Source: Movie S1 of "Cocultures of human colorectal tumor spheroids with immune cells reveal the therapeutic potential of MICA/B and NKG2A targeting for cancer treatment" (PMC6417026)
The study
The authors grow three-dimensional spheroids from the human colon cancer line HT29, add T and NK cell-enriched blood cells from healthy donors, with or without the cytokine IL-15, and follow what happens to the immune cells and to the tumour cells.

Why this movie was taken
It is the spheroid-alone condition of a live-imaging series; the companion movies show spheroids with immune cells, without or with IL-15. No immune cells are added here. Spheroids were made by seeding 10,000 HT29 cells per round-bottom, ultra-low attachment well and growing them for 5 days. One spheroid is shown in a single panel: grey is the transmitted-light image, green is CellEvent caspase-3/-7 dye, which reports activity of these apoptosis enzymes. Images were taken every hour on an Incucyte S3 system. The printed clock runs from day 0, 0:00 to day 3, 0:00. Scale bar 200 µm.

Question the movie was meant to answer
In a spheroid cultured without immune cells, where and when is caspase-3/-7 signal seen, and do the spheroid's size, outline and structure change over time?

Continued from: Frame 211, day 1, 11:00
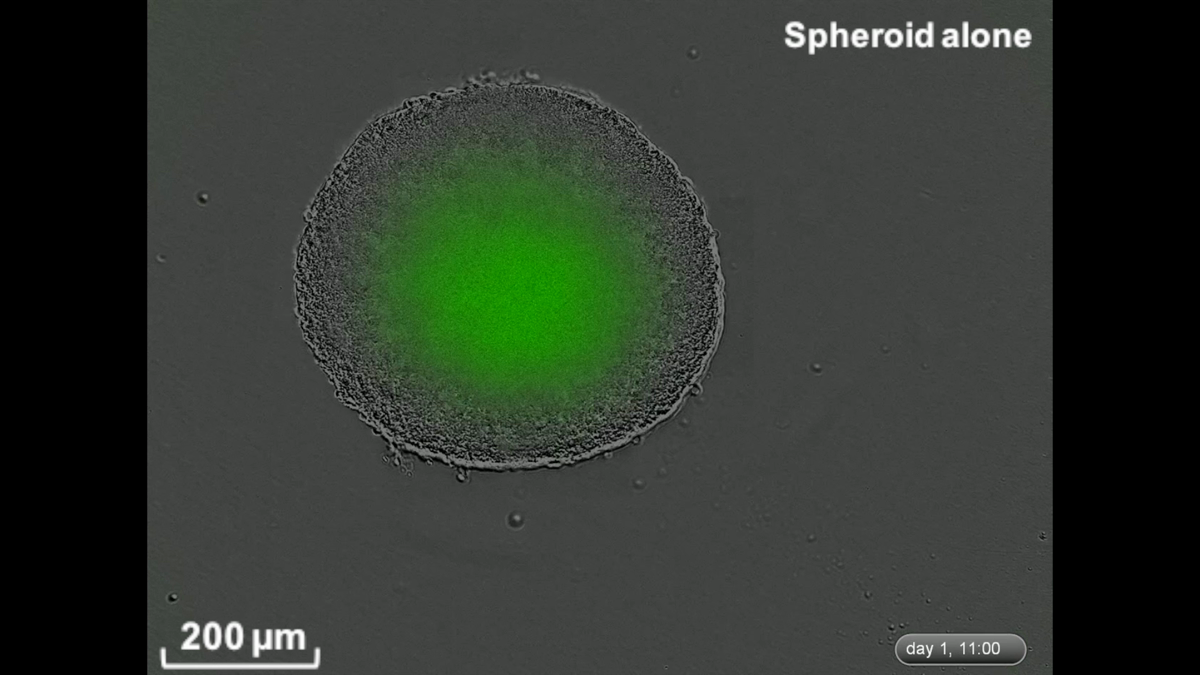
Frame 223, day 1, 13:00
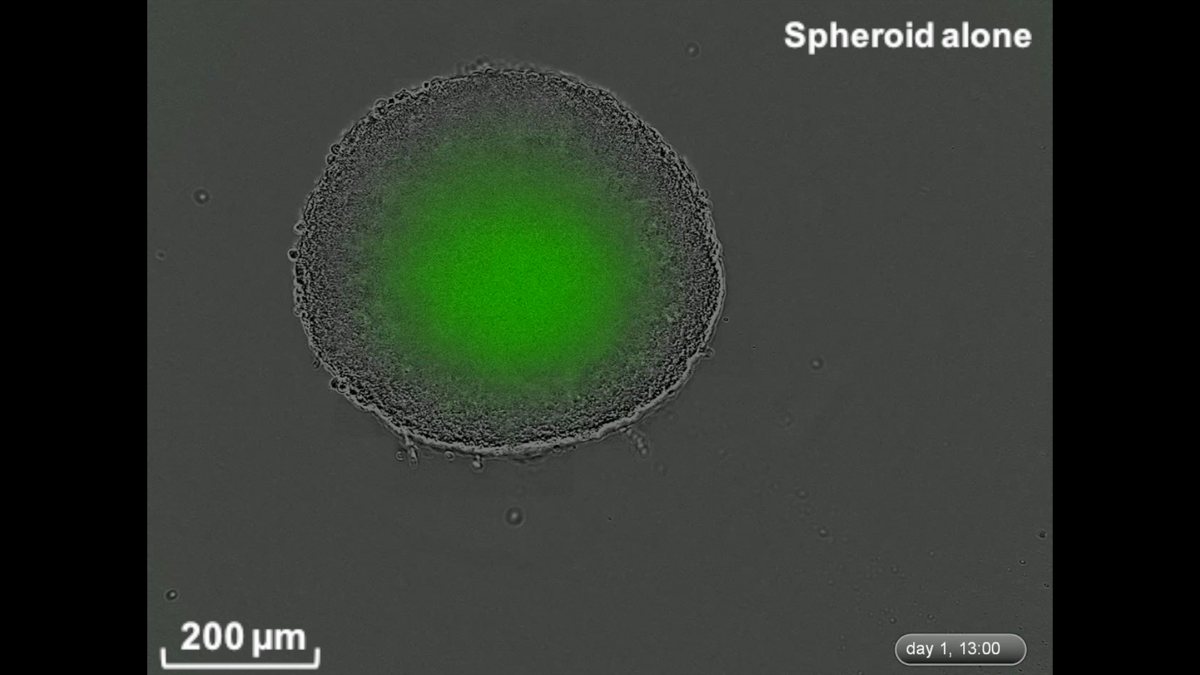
The whole spheroid is still moving toward the former clump's side, while growth and death stay at their earlier levels. Both margins shift about 18 µm that way over the two hours, compared with about 5 µm for loose cells. The spheroid's dimensions stay near 550 by 495 µm. This time the caspase-positive core travels most of the way with it, keeping its off-centre position. Sliding therefore explains this interval better than further tilting, probably because nothing anchors HT29 cells to the non-adherent well.

By 12:00, a short strand of caspase-negative cells projects from the trailing margin, where small cells previously lay against the surface. They probably lag behind while still tethered, although local loosening is possible. Elsewhere, small round bodies stand out more clearly; they could be weakly attached, blebbing or dividing surface cells, and a focus change may exaggerate them. None shows caspase signal, and the rim remains continuous, so this surface roughening is not evidence of apoptosis or spheroid breakdown.

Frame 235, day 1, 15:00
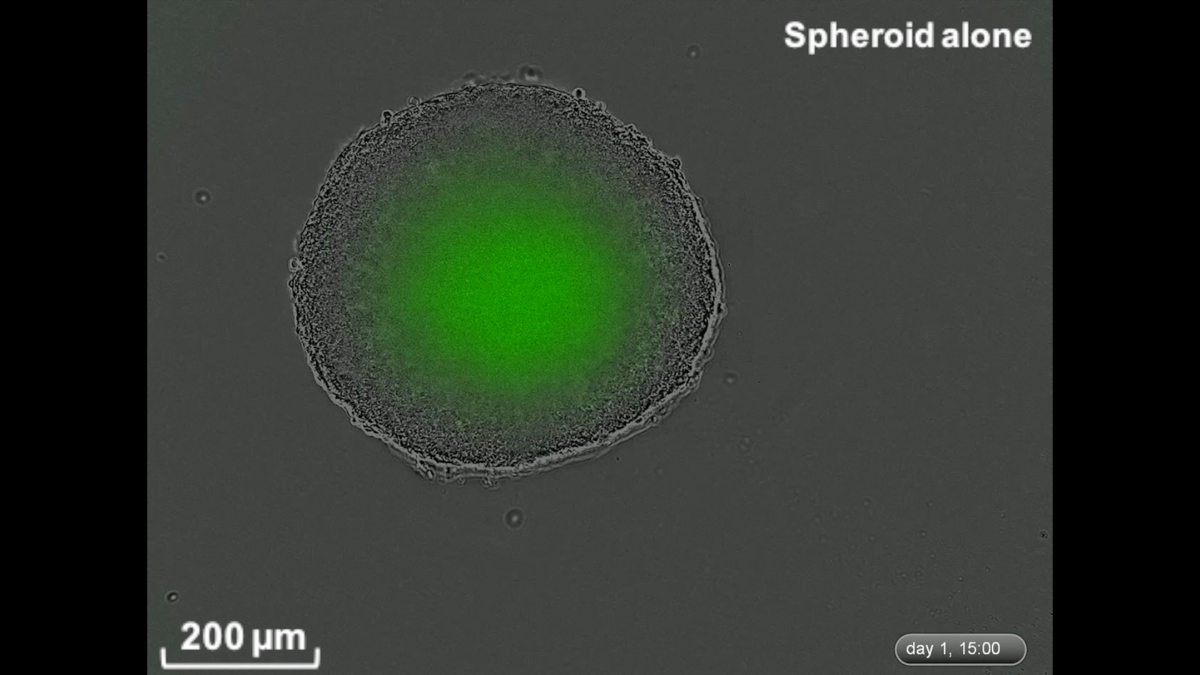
The unanchored spheroid has reversed its movement and is now drifting back, away from the former clump's side, with no change in growth or death. Both margins shift by about 15-25 µm in steady steps over the two hours, while most nearby loose cells move only 2-3 µm. The caspase-positive core shifts less and lies closer to the middle, so the spheroid is probably also tilting back. This reversal suggests passive rocking in the round-bottomed well rather than directed migration.

The cell strand at the formerly trailing margin is lost from view by 14:00 as that margin advances, probably folded against or beneath it; detachment is also possible. Some surface bodies disappear and others emerge elsewhere, as expected if a different part of the surface has turned into profile. A loose body now near the spheroid probably drifted in rather than being shed.

Core signal keeps its brightness and extent. The rim stays continuous and caspase-dark, and the spheroid still measures about 550 by 495 µm.

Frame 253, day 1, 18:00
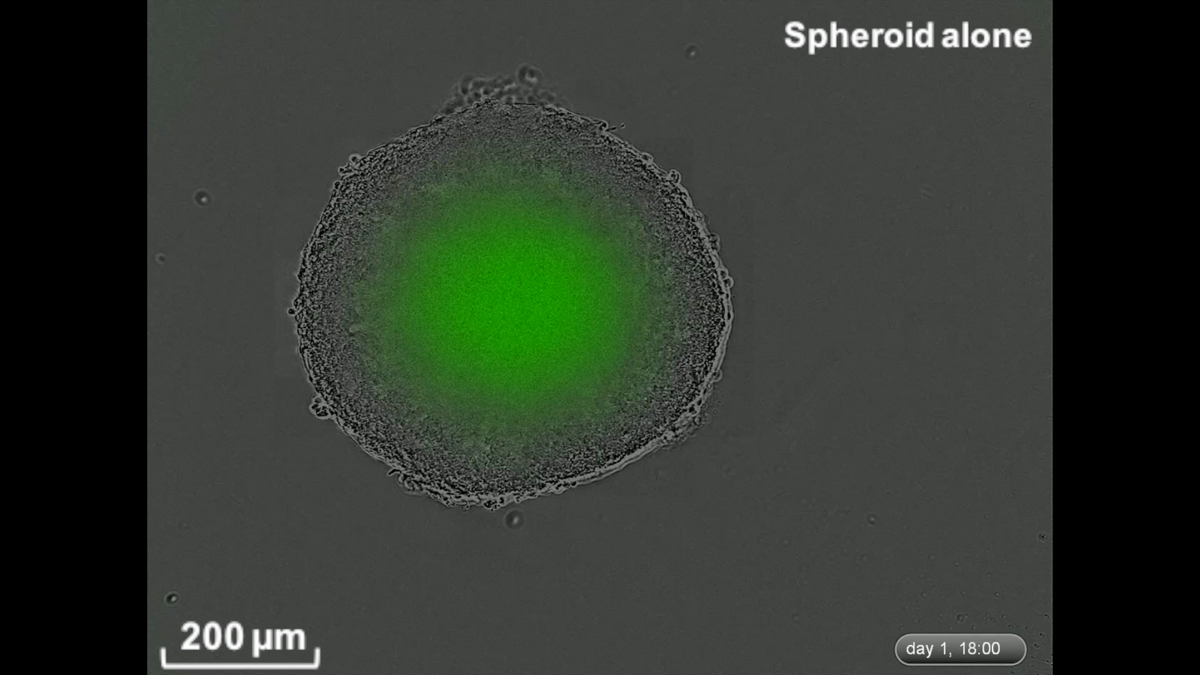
The unanchored spheroid keeps drifting back, and its retreating margin uncovers a cluster of round cells where the clump used to lie. A few of these cells show by 16:00 and many more by 18:00, while the most prominent one barely moves. This makes it likely that much of the clump had been hidden above or below the spheroid since 10:00, rather than absorbed into its outer layer as I had suggested. The cells remain largely caspase-negative, so nothing indicates apoptotic shedding.

The leading margin has moved about 35 µm, almost reaching a stationary loose cell, and the trailing margin about 20 µm. The caspase-positive core has moved about 20 µm and now lies near the middle, consistent with sliding plus some tilting back. The spheroid measures roughly 560 by 515 µm; with tilting, this is only weak evidence of renewed growth.

Core signal is steady, and the rim remains continuous and caspase-dark despite a few new surface projections.

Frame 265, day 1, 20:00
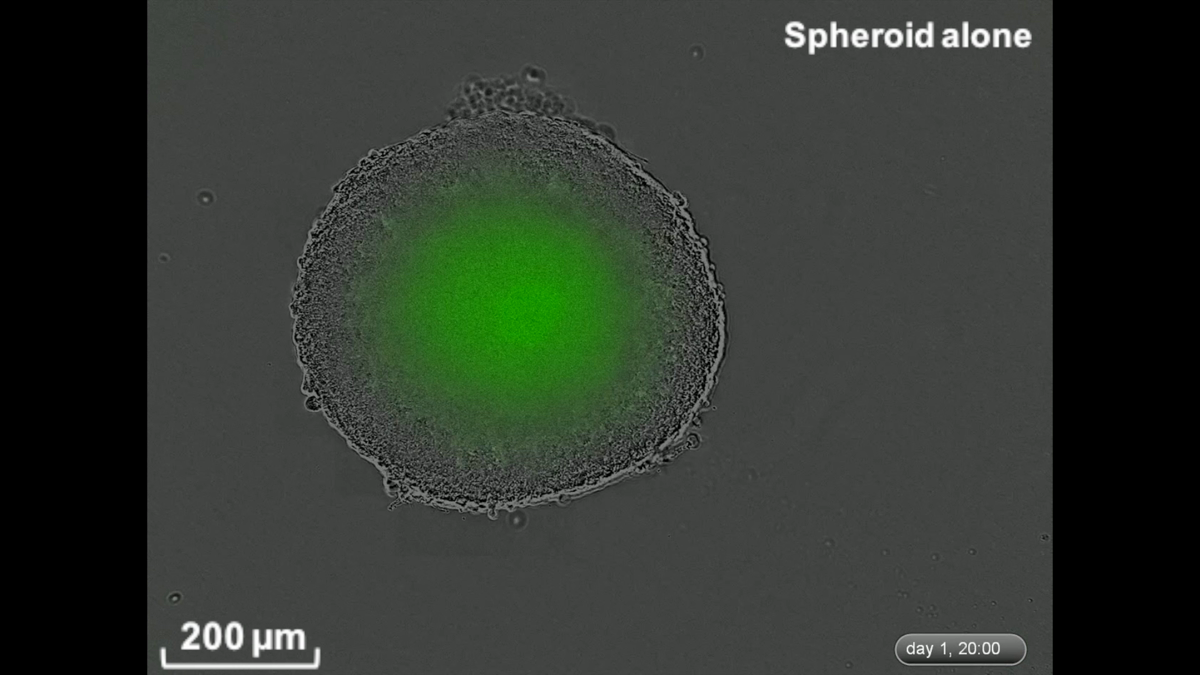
The caspase-positive core dims in a single step between 19:00 and 20:00, while the spheroid completes its slide off the clump. Away from the display's ceiling the loss is about a tenth at every depth, from the inner core to its faint edge. The brightest zone therefore shrinks to a small central patch, about 100 µm across, while the signal's outer limit barely changes, so the area of past or ongoing death is neither spreading nor clearing. Recovery of core cells cannot explain this, since cleaved CellEvent dye stays on DNA. Dye leaking from disintegrating cells would hardly take the same fraction everywhere within one hour, so this is more probably a change in light collection or focus, which also altered the look of the clump, than a cellular event.

Both margins move about 10-15 µm away from the clump, and the core follows by a similar amount, so sliding dominates. More round, caspase-negative clump cells are uncovered, strengthening the view that they had been hidden rather than incorporated. The margin now reaches the stationary loose cell opposite.

Size is unchanged, at about 550 by 510 µm. The rim remains continuous and caspase-dark; a rounded body protruding near the leading side is also caspase-negative.

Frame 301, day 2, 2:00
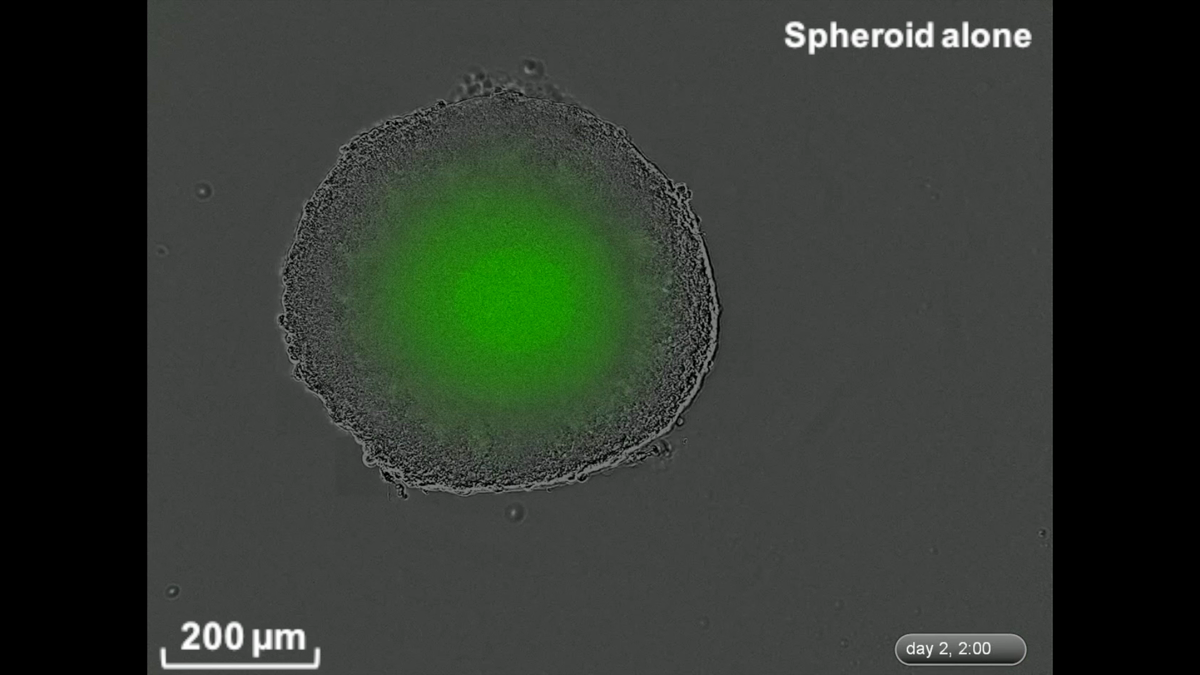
The HT29 core gains caspase signal slowly, by about 1% an hour, while the spheroid neither grows nor breaks down. Its brightest patch widens hour by hour, from about 100 to 140 µm across, but the signal's outer limit hardly moves, so death is not spreading into the rim. The rise is far slower than the one-hour dimming before it and recovers only about half of that loss, so it is not simply that step undone. Continuing apoptosis within the core could be adding cleaved dye. Gradual refocusing could also contribute, and the patch lies near the display's ceiling, where small changes look large.

The brightening starts while the spheroid is almost still relative to the loose cells, so sliding did not cause it. Only after midnight do both margins move nearly 20 µm back over the clump, hiding many of its cells; the core follows less, suggesting slight tilting. This second reversal again fits passive rocking of an unanchored spheroid.

Size stays near 555 by 510 µm, so any division is roughly balanced by loss or hidden in thickness. The rim remains continuous and largely caspase-dark, and the few protruding cells are caspase-negative.

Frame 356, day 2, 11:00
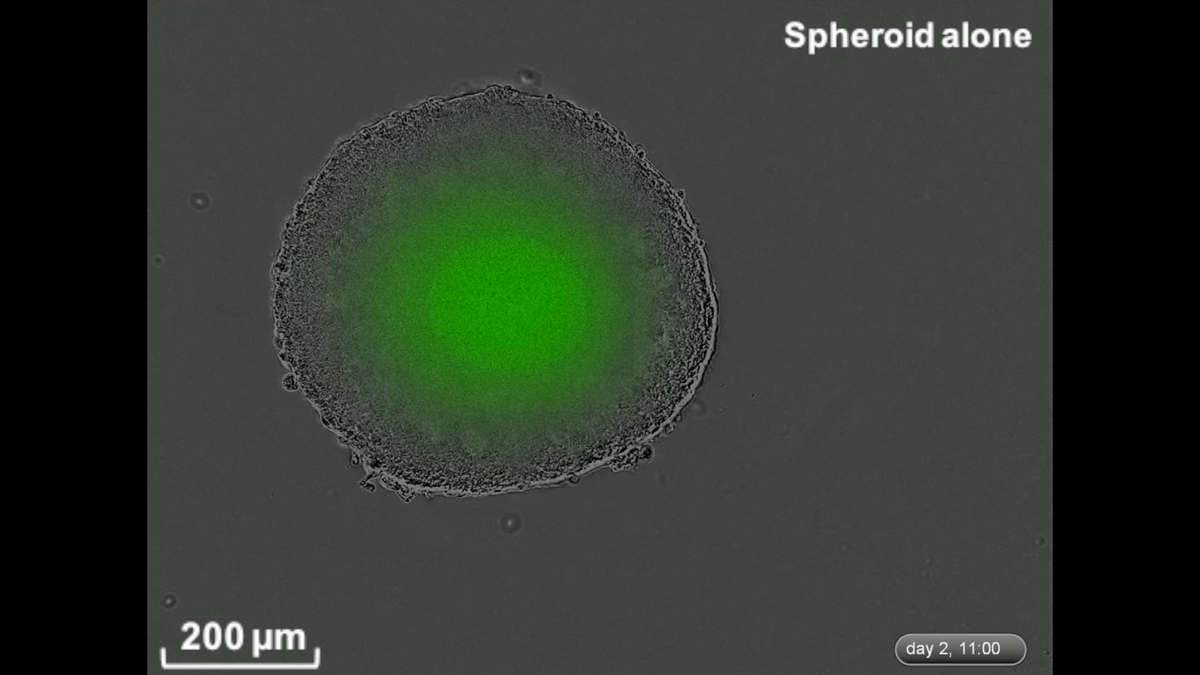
The core of the spheroid is still accumulating caspase signal, at a steady rate of a little over 1% an hour, and the gain includes its outer part. Its brightest patch widens from about 140 to 185 µm, and the faint outer limit moves about 5 µm outward on each side. Because the rise has now continued for about 15 hours, through sliding and tilting, a single refocusing is a less likely explanation than before. Ongoing apoptosis among starved core cells is probably adding cleaved dye, although slow thickening of the core or continued dye entry would look similar.

Slow growth may have resumed: both axes gain about 10 µm, to roughly 570 by 525 µm, close to measuring error. The caspase zone's faint edge thus keeps roughly its distance from the surface, leaving a dark rim of about 75 µm. Division in the outer layer could produce this growth, but so could flattening.

Relative to the loose cells, the margin advances nearly 20 µm over the clump and by 8:00 has hidden all but its most prominent cell; earlier uncovering suggests concealment, not incorporation. Small cells protruding opposite the clump are caspase-negative, and the rim remains cohesive and largely caspase-dark.

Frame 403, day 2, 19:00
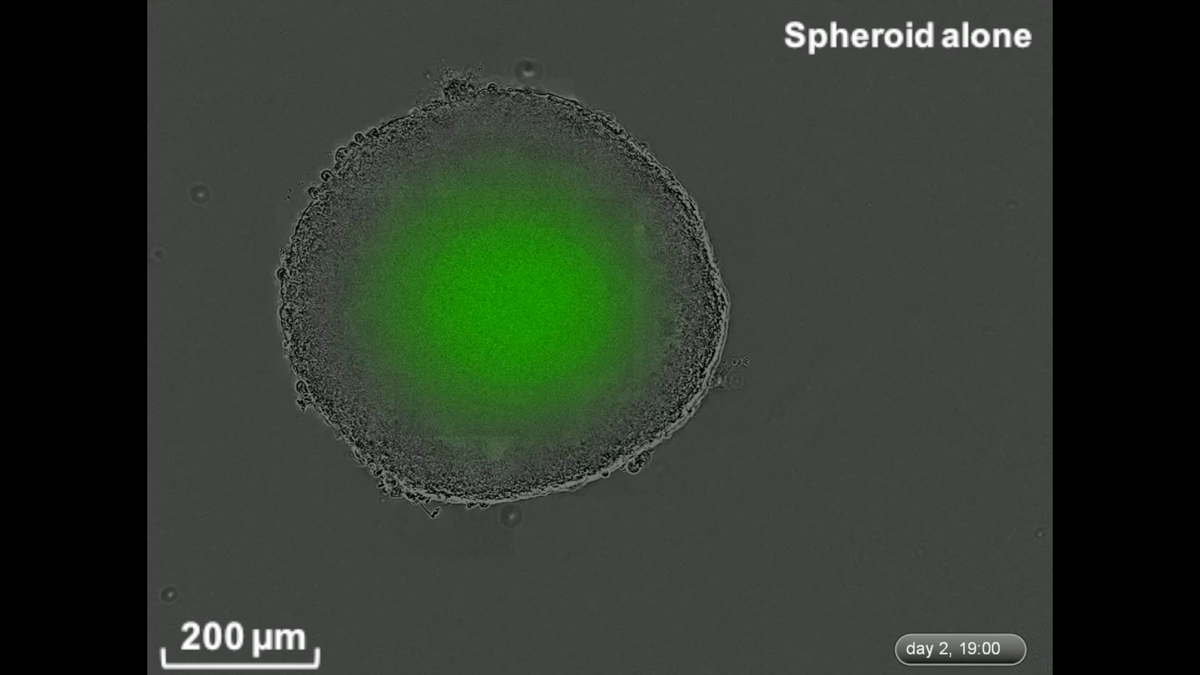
Apoptosis probably continues in the starved core: its caspase signal gains about a tenth more, at the same steady pace. The brightest patch widens from about 185 to 215 µm, and the outer part of the core gains proportionally more than the part nearer the centre. The faint limit creeps from about 416 to 423 µm, still leaving a largely caspase-dark rim of about 70-75 µm. The gradual rise again favours accumulation of cleaved dye over a focus jump, though added core thickness or a softer image could contribute. The spheroid measures about 570 by 530 µm, so any further net growth is within error.

A granular cluster erupts on the margin opposite the core's centre from the former clump's side between 14:00 and 15:00, at a place that was nearly smooth an hour earlier, while neighbouring surface bumps keep their places. It is denser by 16:00, with tiny particles spread around it, and remains attached at 19:00. This suggests that surface HT29 cells loosened or disintegrated there, or that dead material was pushed out, rather than old debris turning into view. It lacks caspase signal, so apoptosis is not shown; caspase-independent death is possible. The margin beneath stays continuous.

More rounded, caspase-dark bodies protrude nearby, so the surface is roughening locally. After 16:00 the spheroid and its core slide sideways together by about 10-15 µm, again as an unanchored body.

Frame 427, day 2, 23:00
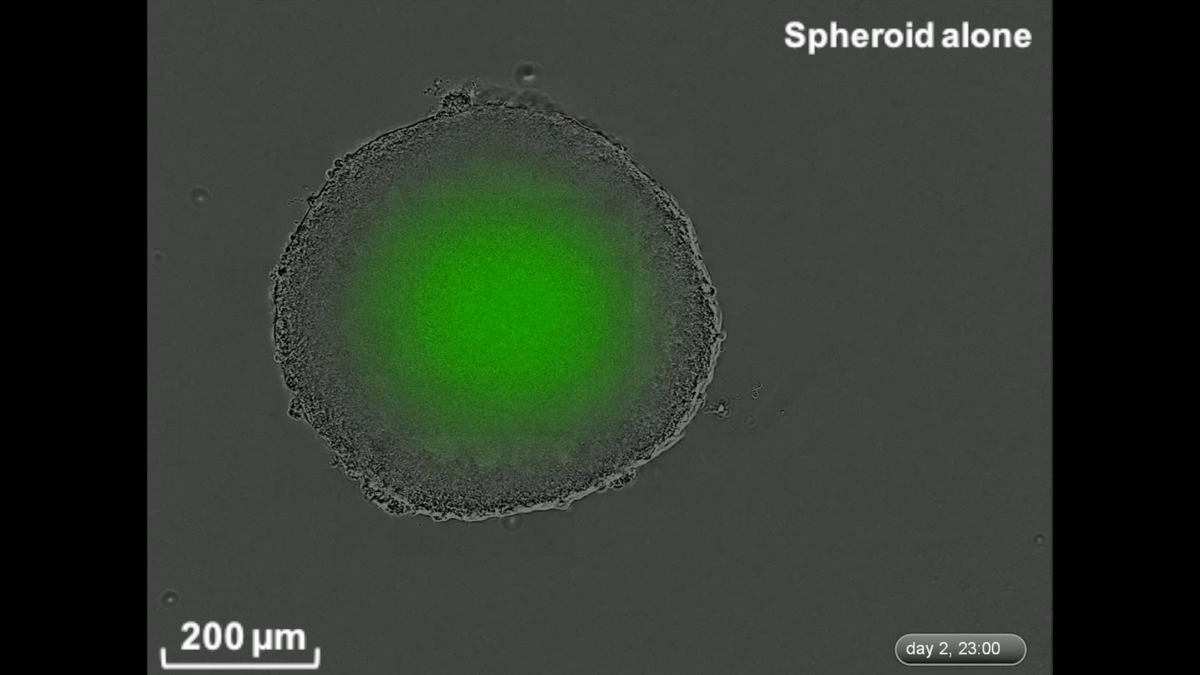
The core keeps accumulating caspase signal at its earlier pace, gaining about 5% in four hours. The rise shows in the outer part of the core, while the brightest patch, near the display's ceiling, widens only slightly, to about 220 µm. The faint outer limit moves a couple of micrometres outward on each side, less than its blur, so cleaved dye is still being added but death is not sweeping into the rim. The spheroid's size also holds, at about 575 by 535 µm.

The unanchored spheroid slides steadily about 20 µm away from the granular cluster's side, while most loose cells shift less than 5 µm. The core follows only partly, so slight tilting probably continues. The cluster travels with the margin, which shows it is attached to the spheroid rather than resting on the well; it remains caspase-negative. The retreating margin also uncovers blurred, rounded material beside the stationary prominent cell, where the loose clump lay before. It is probably part of that clump, which again fits concealment rather than incorporation.

On one flank, small bodies once beside the margin now lie farther apart, suggesting minor shedding or drift without caspase signal. Several surface bumps near the cluster look flatter, and the rim remains continuous.

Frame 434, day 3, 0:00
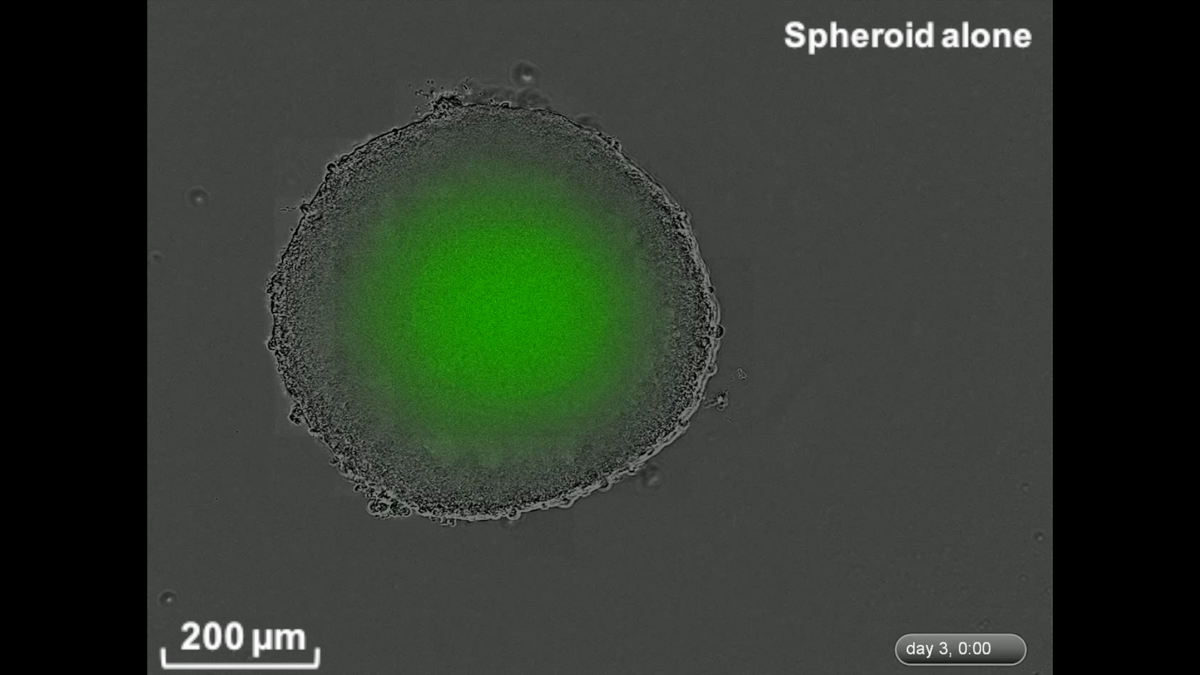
The spheroid ends the recording as a cohesive body with caspase signal confined to its core, and in this last hour neither growth nor death changes measurably. It remains about 575 by 535 µm, and the core's brightest caspase patch stays near 220-225 µm across.

The main event is passive movement. The granular cluster and several surface bumps shift the same way around the circumference, by roughly 10-15 µm, while loose cells away from the spheroid move less than 5 µm. The unanchored spheroid has therefore probably turned a few degrees. Rounded cells on the flank stand out more and the cluster looks flatter, partly because of this turn; all remain caspase-negative.

Over three days the spheroid has widened by about a sixth, probably through division in its outer layer, with flattening a possible contributor. Since the early rise, the faint edge of the core's caspase signal has widened by about the same fraction, so a caspase-dark rim of about 70 µm has persisted. Without immune cells, death therefore stayed central, enlarging no faster than the spheroid, and the surface roughened only locally.

